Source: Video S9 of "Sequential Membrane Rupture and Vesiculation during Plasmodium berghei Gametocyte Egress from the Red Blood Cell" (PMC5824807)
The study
The authors film how male and female gametocytes of the rodent malaria parasite leave their host red blood cell after activation. Two membranes surround the parasite: the parasitophorous vacuole membrane and the red blood cell membrane. An activated male gametocyte can form eight motile, flagellum-like gametes (exflagellation).

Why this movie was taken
It is one of the high-speed recordings of single egress events, and follows a male gametocyte. Infected mouse blood was diluted 1:100 in activation medium, and observation began about 2 min after activation. Imaging was by differential interference contrast, 100x objective, high-speed camera. It is a single grey panel with black side bars, without stain or fluorescent marker. Other blood cells share the field; no label marks the cell of interest. The strain, frame interval and clock time are not stated for this movie, and no scale bar is visible in the supplied frames.

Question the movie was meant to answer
What happens to the host cell membrane and to the flagella during egress of this male gametocyte, and how are the two related in time?

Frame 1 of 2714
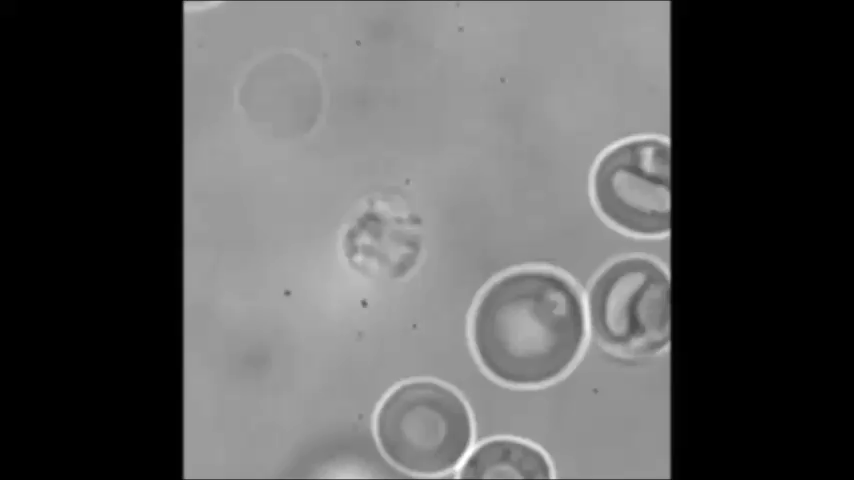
The male gametocyte of *P. berghei* lies inside a red blood cell, enclosed by its vacuole membrane and then by the host membrane with its spectrin skeleton. In other work, a temperature drop, a pH rise and xanthurenic acid trigger cGMP and calcium signalling. The male then replicates its DNA three times and assembles eight axonemes in its cytoplasm within about ten minutes, while secreted proteins, including a perforin, help open the two membranes. The recording tests whether the host membrane gives way before, during or after the flagella start to beat and emerge.

The likeliest subject is the rounded, coarsely granular cell near the centre of the field. Its granules probably include haemozoin, and it lacks the dense haemoglobin that gives the neighbouring red cells their sharp contrast. Its host has therefore probably already lost haemoglobin, or the parasite is already free; the faint outline around it could be a remaining host membrane or an optical halo. The nearby pale, empty disc resembles a lysed red cell ghost. Several neighbours keep their haemoglobin and smooth borders, and one holds a small inclusion that may be a parasite. No free flagellum is visible, and one still image cannot show whether axonemes are beating inside.

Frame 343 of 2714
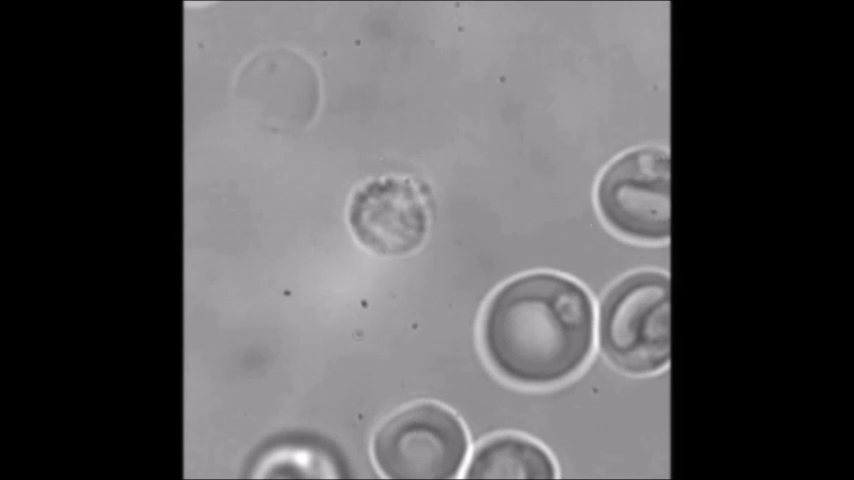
The male gametocyte has stayed whole and rounded, with no flagellum outside it, so gamete release has not begun. Its interior goes from coarse patches to finer, curved streaks, while the dark granules, probably haemozoin, lie mostly along the edge, densest on the side toward the ghost. The streaks could be axonemes coiled in the cytoplasm, where *Plasmodium* builds them without intraflagellar transport. They keep nearly the same course between closely spaced frames, so they are not beating visibly; a slow roll of the cell could also have exposed them.

Early in the interval a thin, smooth contour becomes traceable around most of the parasite, which sits off-centre inside it with a clear gap on the granular side. A membrane around an off-centre parasite explains this better than an optical halo. It could be the host's or the vacuole's; if it is the host's, the red cell has lost its haemoglobin but still wraps the parasite. The neighbouring red cells drift and turn but keep their haemoglobin, so there is no general lysis.

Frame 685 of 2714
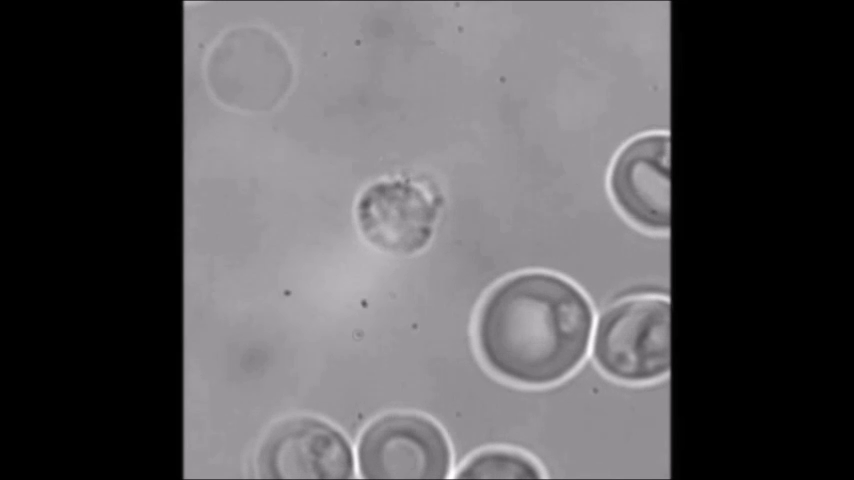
The male gametocyte still holds its flagella inside, but it now sits off-centre within a loose envelope, and the space between parasite and membrane shows more clearly. On the side facing the nearest intact red cells, the faint contour bulges away from the parasite. Midway through the interval a dark patch appears in that gap, and it ends as a compact body at the envelope's edge, separated from the parasite by a bright cleft. It could be a haemozoin granule, a membrane fragment or a flagellum loop seen end-on; no beating is resolved.

This strengthens the case for a real membrane, probably the haemoglobin-depleted host membrane, though the vacuole membrane remains possible. The curved streaks have given way to coarser mottling, so they do not mark steady axoneme assembly; rolling or focus may have exposed them. The ghost drifts away, fading and returning as its focus or tilt changes, while neighbouring red cells retain their haemoglobin.

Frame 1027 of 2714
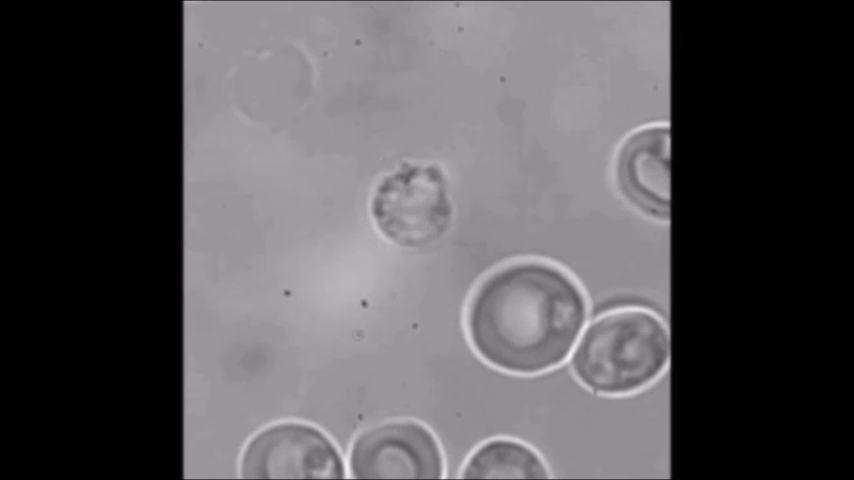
The male gametocyte has still released no flagellum, but the membrane around it changes shape. Early in the interval the bulge beside the parasite narrows and folds down onto it, closing the bright cleft, and the compact dark body merges with the rim. The closing gap fits a slack membrane settling back as the cell turns, more than a membrane breaking open, because the outline stays closed and rounded. By the end, two dark knobs flank a shallow notch on the granular side. Axonemes pushing from inside could deform the surface this way, but the interior changes only slowly between closely spaced frames, so rolling that brings haemozoin-rich projections into profile is more likely.

The larger neighbouring red cell keeps its haemoglobin and a compact inclusion, probably a parasite. In the smaller cell touching it, a dark curved band gives way to a looped, mottled pattern late in the interval as the cell shifts. It may also hold a parasite, but turning could explain the change, and its border stays intact.

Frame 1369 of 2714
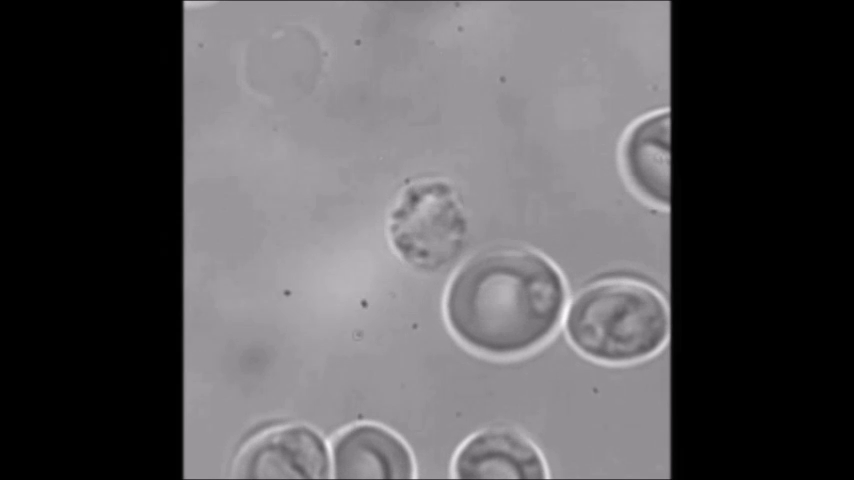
The male gametocyte has still released no flagellum, halfway through the recording, so any axonemes it has built remain inside. The two knobs and the notch between them soften during the interval, and dark granules, probably haemozoin, come to lie scattered around most of the periphery of a paler interior. That loss favours rolling or a passing surface deformation over a flagellum steadily forcing its way out. The interior also looks nearly the same from one closely spaced frame to the next, so no vigorous beat is stirring it.

Late in the interval a smooth contour again stands just outside the granular rim on the side toward the ghost, bridging the shallow notch. This fits a host or vacuole membrane that is still in place, so there is no sign yet that the confining membrane has opened.

The gametocyte and the larger red cell come close to touching, probably by drift, and that cell keeps its haemoglobin and inclusion. In its smaller partner, the curved band returns and then becomes looped again, so turning or focus explains this better than parasite development.

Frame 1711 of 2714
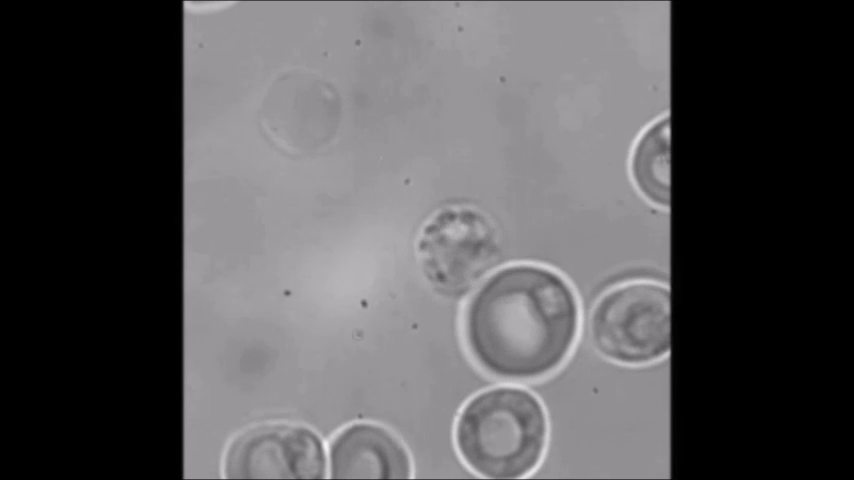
The male gametocyte still holds its flagella inside, but it now looks rounder, with a faint smooth contour outside its granules along much of the edge. The dark granules, probably haemozoin, form a beaded arc just inside this contour, on the side away from the larger red cell. A thin, haemoglobin-depleted host membrane or the vacuole membrane could produce that outline. Because the contour builds up over many frames while the neighbouring red cells keep the same focus, a real membrane is likely, and it still looks closed where it can be followed. The granule pattern keeps changing slowly, which fits rolling or gentle stirring from within, but no axoneme or beat is resolved.

The gametocyte comes to lie against the larger red cell, while the smaller partner separates and another red cell arrives. The larger cell keeps its haemoglobin and inclusion, so this contact has not damaged it.

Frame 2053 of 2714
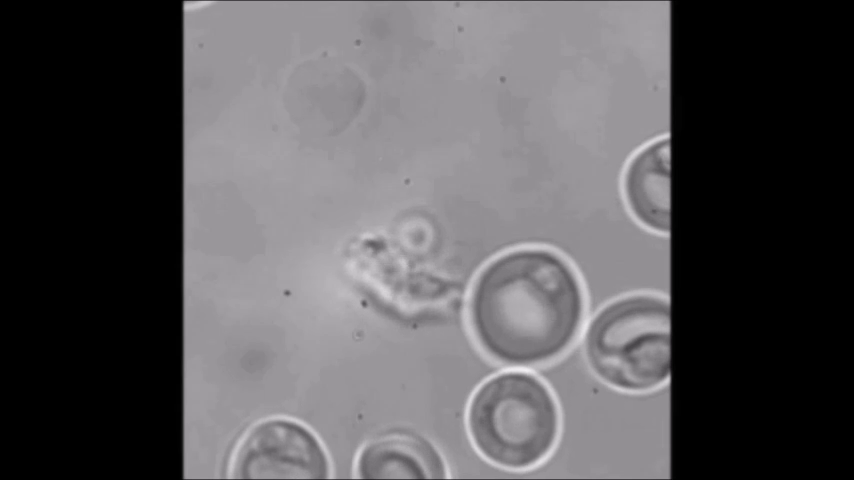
The male gametocyte abruptly loses its rounded shape, probably because the membrane that confined it, most likely the host's, has given way. It is still round with its smooth contour about 100 frames into the interval. Within the next 50 to 60 frames that contour gathers into a crescent along one side, the body flattens and becomes angular, and the contour cannot be followed again. A dome then swells on the side toward the ghost and rounds up into a ring-shaped body, which persists there. It is probably a vesicle of host or vacuole membrane, though a bleb of the parasite is possible.

The body later draws out into an elongated form that ends in two short prongs against the larger red cell. A thick band along one long edge could be bundled axonemes pressing on the surface or folded membrane. The shape moves one way, from round to angular to elongated, and then settles; it never swings back and forth, so beating flagella need not have driven it. No separate flagellum is seen at this focal level, so the membrane appears to fail before any gamete emerges. The larger red cell keeps its haemoglobin.

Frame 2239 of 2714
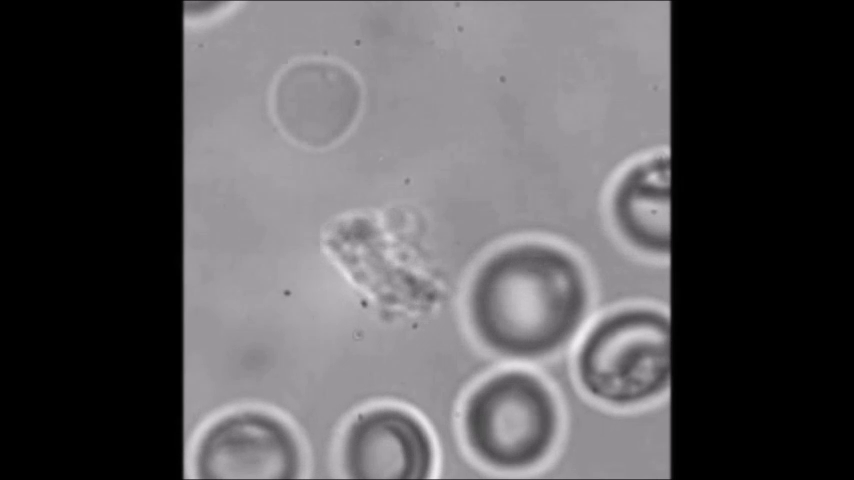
The male gametocyte holds its collapsed, elongated form for most of the interval and still shows no free flagellum. The prongs draw back slightly from the larger red cell early on, and the outline then changes only a little. A vigorously beating flagellar bundle should rework the shape from moment to moment, and closely spaced frames show no such motion. Loss of a confining membrane, a stiff axoneme bundle inside or adhesion to the glass could each hold this shape; very slight beating could still be missed.

The ring-shaped body stays at the parasite's side throughout, which fits a vesicle of host or vacuole membrane still attached to it. Late in the interval the focal plane shifts, and more than one faint rounded outline appears there, possibly several vesicles. The same shift replaces the thick band with a thin edge and scattered granules, probably haemozoin, so the band is poor evidence for axonemes. The neighbouring red cells keep their haemoglobin.

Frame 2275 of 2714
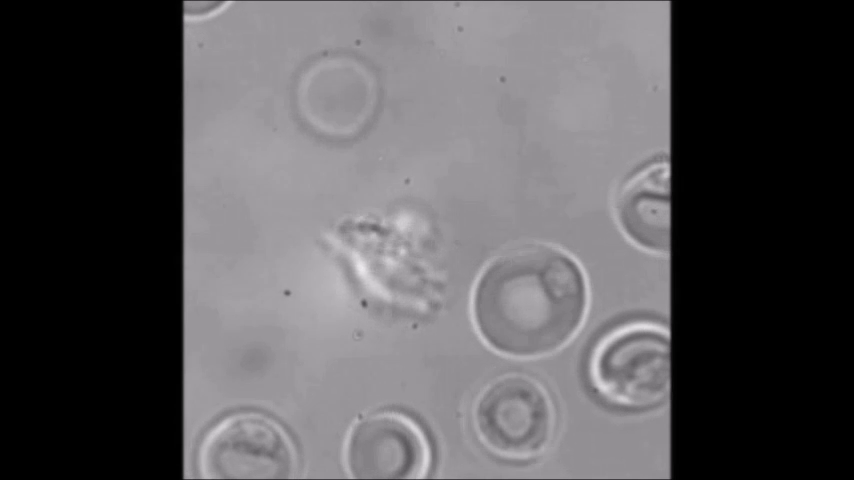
The male gametocyte keeps its elongated, collapsed form and still shows no free flagellum. As the focal plane moves through the field, a long curved ridge appears along its side away from the ghost, with shorter streaks running toward blunt projections facing the larger red cell. Bundled axonemes under the surface could make this pattern, but so could folded membrane. No wave travels along the ridge in these samples, so a beat remains unproven.

The ring-shaped body blurs into a bright spot within a larger, faint rounded outline, still at the parasite's side. This fits attached membrane vesicles at different depths, but does not identify their source or show them forming now.

The intact red cells lose their dark rims together as the ghost's edge reverses contrast, so this is focus and not haemoglobin loss. In the larger one, the inclusion now resolves as a sharply bounded body at the cell's edge, probably a younger parasite in its vacuole.

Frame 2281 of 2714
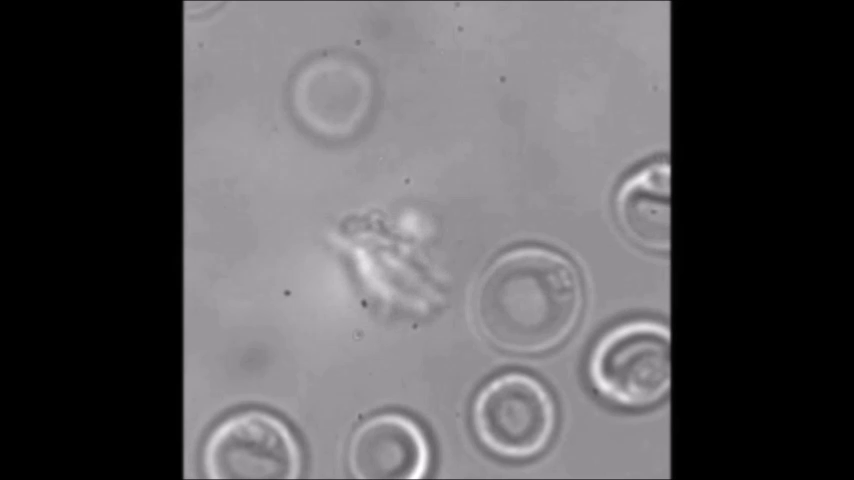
The male gametocyte keeps its collapsed, elongated form across these six frames, with no clear flagellum outside it. Its interior now resolves into several roughly parallel streaks running from the long ridge toward the projections facing the larger red cell. Such an array would fit axonemes gathered into bundles, or gametes lying against the body, better than the single ridge did. Pleated membrane could look the same, and because the focus is still moving, the streaks were probably exposed, not newly formed. They show no clear travelling bend, though six frames may be too short to catch one.

At the opposite end, small looped outlines sharpen beside the granules, possibly membrane folds or tiny vesicles. The larger vesicle-like body remains attached as a bright spot.

The neighbouring red cells regain dark outer rims, so they have not lysed. The inclusion in the larger one breaks up into several small bright spots, so its sharp boundary in my last note depended on focus and says little about its stage.

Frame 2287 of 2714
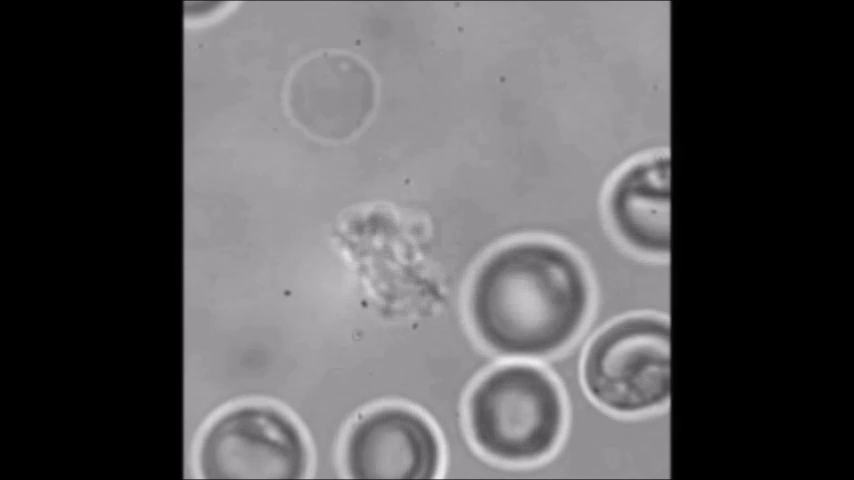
The male gametocyte keeps its collapsed, elongated outline and shows no free flagellum, so the main change is the depth at which it is seen. The parallel streaks give way to a mesh of granules, probably haemozoin, and small loops, with only a short dark streak left at the end facing the larger red cell. My last note leaned too far toward bundled axonemes: an array that vanishes with focus could equally be pleated surface membrane, although axonemes could still lie at another depth.

At the end nearer the ghost, a faint smooth contour now bounds the granules, and the attached bright spot is again a ring with a dark centre. Both fit leftover membrane and a persistent vesicle, but host and vacuole membrane cannot be told apart.

The ghost is now a thin rim around an empty interior, whereas the intact red cells look dense at the same focus, confirming that they keep their haemoglobin. The red cell at the field's edge shows a lobed, granular body, probably another parasite.

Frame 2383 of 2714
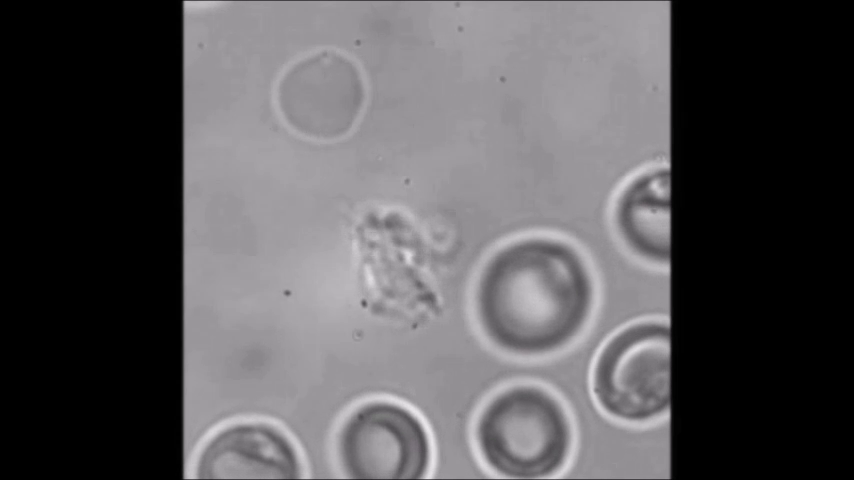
The male gametocyte pushes out a first, short process, the best candidate so far for an emerging flagellum. At the start of the interval the corner nearer the ghost is smooth, even at a focal level close to the one that later shows the process. A stub then appears there, and by the later frames it reaches out for about a fifth of the body's length. This comes long after the body collapsed, so any gamete exit follows the loss of the confining membrane. A strand of membrane drawn out from the corner would look similar, and no travelling bend is seen.

The collapsed body narrows modestly and turns, the end nearer the ghost shifting toward the larger red cell while the opposite end stays nearly in place, as if held to the glass. The long ridge on the far side returns in much the same place each time the focus does, so it is a lasting structure, either a stiff bundle or a membrane fold.

The ring-shaped body follows the moving end and stands slightly farther out, with a second faint outline beside it, fitting a cluster of tethered membrane vesicles. The smaller red cell separates from the larger one, and both keep their haemoglobin.

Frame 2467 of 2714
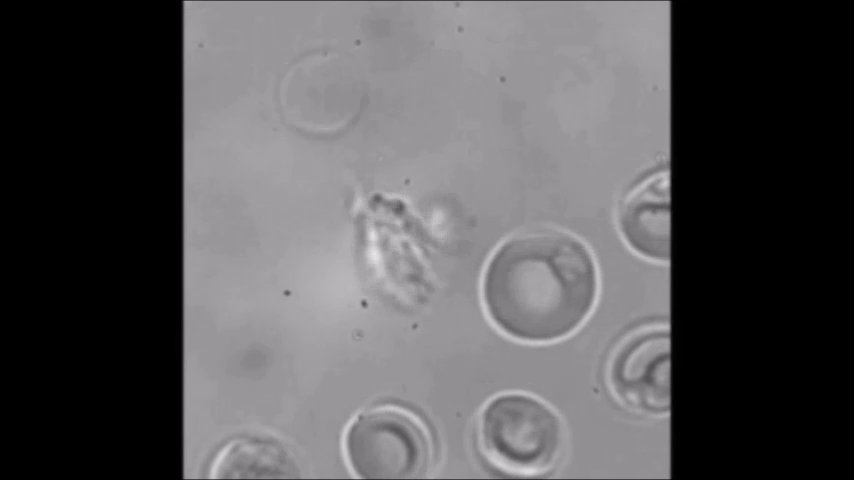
The male gametocyte extends its thin process further from the end nearer the ghost. At the focal level that showed it before, it now reaches about a quarter of the body's length, and a compact dark spot marks its tip. It cannot be a mere effect of depth, so something is growing or being drawn out. In other work on *P. berghei*, the basal body leads each microgamete out of the cell (PMC10719364), and a flagellum advancing tip first would fit. A strand of membrane would look similar, however, and the process shows no travelling bend. It advances slowly and does not lash, so normal exflagellation is not established. When the focus moves to the opposite side, the same process appears only as a faint bright streak.

The body stays elongated, and lengthwise streaks return beside the long ridge. They fit stiff axoneme bundles or lasting surface folds better than newly formed structures, because they come and go with focus.

The ring-shaped body stays beside the parasite, blurring into a bright spot by the end, so these membrane remnants are probably still tethered. The larger red cell keeps its haemoglobin, and its probable parasite again resolves as a compartment at the cell edge.

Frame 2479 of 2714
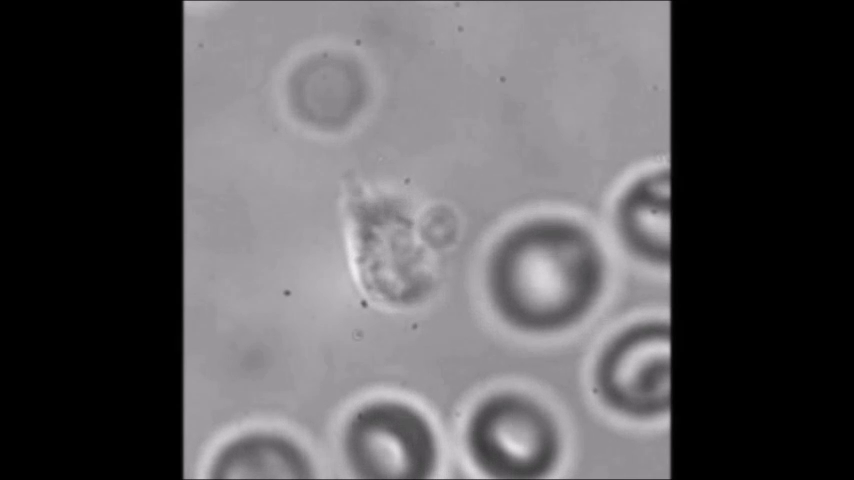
The male gametocyte keeps its collapsed form and still shows no free flagellum; over these twelve frames the focal plane moves more than the parasite does. The process at the end nearer the ghost survives the shift, so it is a real projection with some depth. It now appears continuous with the long edge ridge. One stiff axoneme bundle running along the side and poking out at the corner would fit, but so would a membrane fold drawn to a point, and no bend travels along either.

The ring-shaped body fades from a bright spot, nearly disappears, then resolves as a closed, rounded vesicle with mottled contents against the parasite's side. It did not detach or re-form. Its contents could be trapped cytoplasm or smaller vesicles, and its membrane source remains unknown.

The ghost now looks like a faint, slightly dark disc, so calling it empty was too strong: it may retain a little haemoglobin. The neighbouring red cells, far denser, have not lysed.

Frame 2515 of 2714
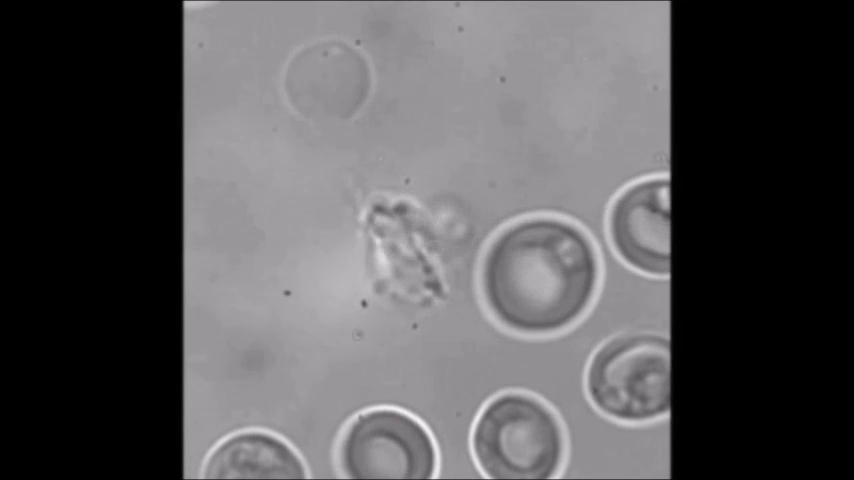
The male gametocyte stays collapsed and angular with no free flagellum, and most of this change is again depth. As the focus moves, the thin process and the long edge ridge briefly line up as one continuous streak, then fade together. That supports a single structure lying at one level, either a stiff axoneme bundle or a membrane fold; the faint trace left at the corner argues against withdrawal. A second dark, beaded line then appears along the side facing the larger red cell, ending in a pointed corner. It could be another bundle or haemozoin lining a pleat, and it holds its course across the last samples with no resolved bend.

The vesicle blurs into paired bright spots beside the parasite, so it probably remains attached.

The ghost's interior now nearly matches the medium, which weakens my last note's suggestion of residual haemoglobin. The intact red cells remain denser, and several reveal internal bodies, some probably parasites.

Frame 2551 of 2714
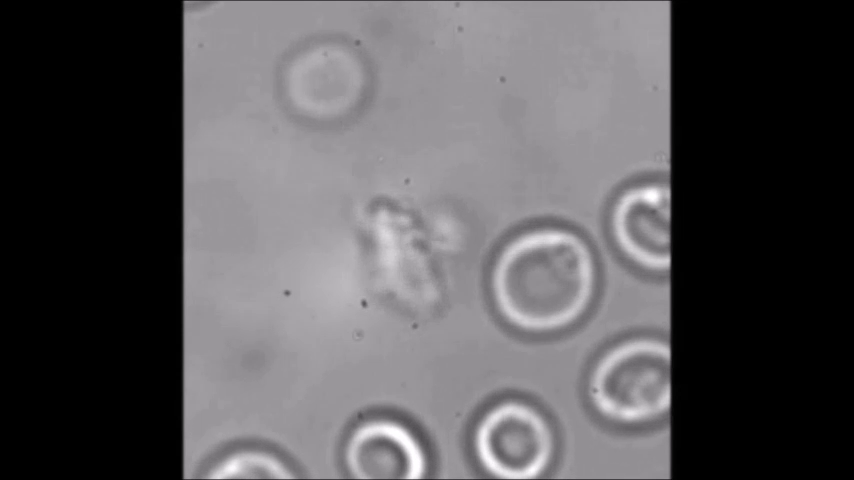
The male gametocyte stays collapsed and elongated, still with no clear free flagellum, so these frames add no evidence of exflagellation. The dark, beaded line facing the larger red cell breaks into separate granules and short streaks as the focal plane moves, and the long ridge broadens into a diffuse bright band. My last note gave that beaded line too much weight as a possible axoneme bundle; haemozoin along a membrane pleat explains it equally well. The thin corner process fades in the same sweep, which does not show that it withdrew.

The vesicle cluster passes from paired spots through a ring to a blurred bright patch, always beside the parasite. It is probably still tethered, with its membrane source unknown.

The ghost's interior now looks brighter than the medium, so its earlier match depended on focus and leaves residual haemoglobin undecided. The intact red cells reverse rim contrast at different moments because they lie at different heights, not because they lyse. The larger one's inclusion persists throughout, supporting a real compartment, probably a parasite.

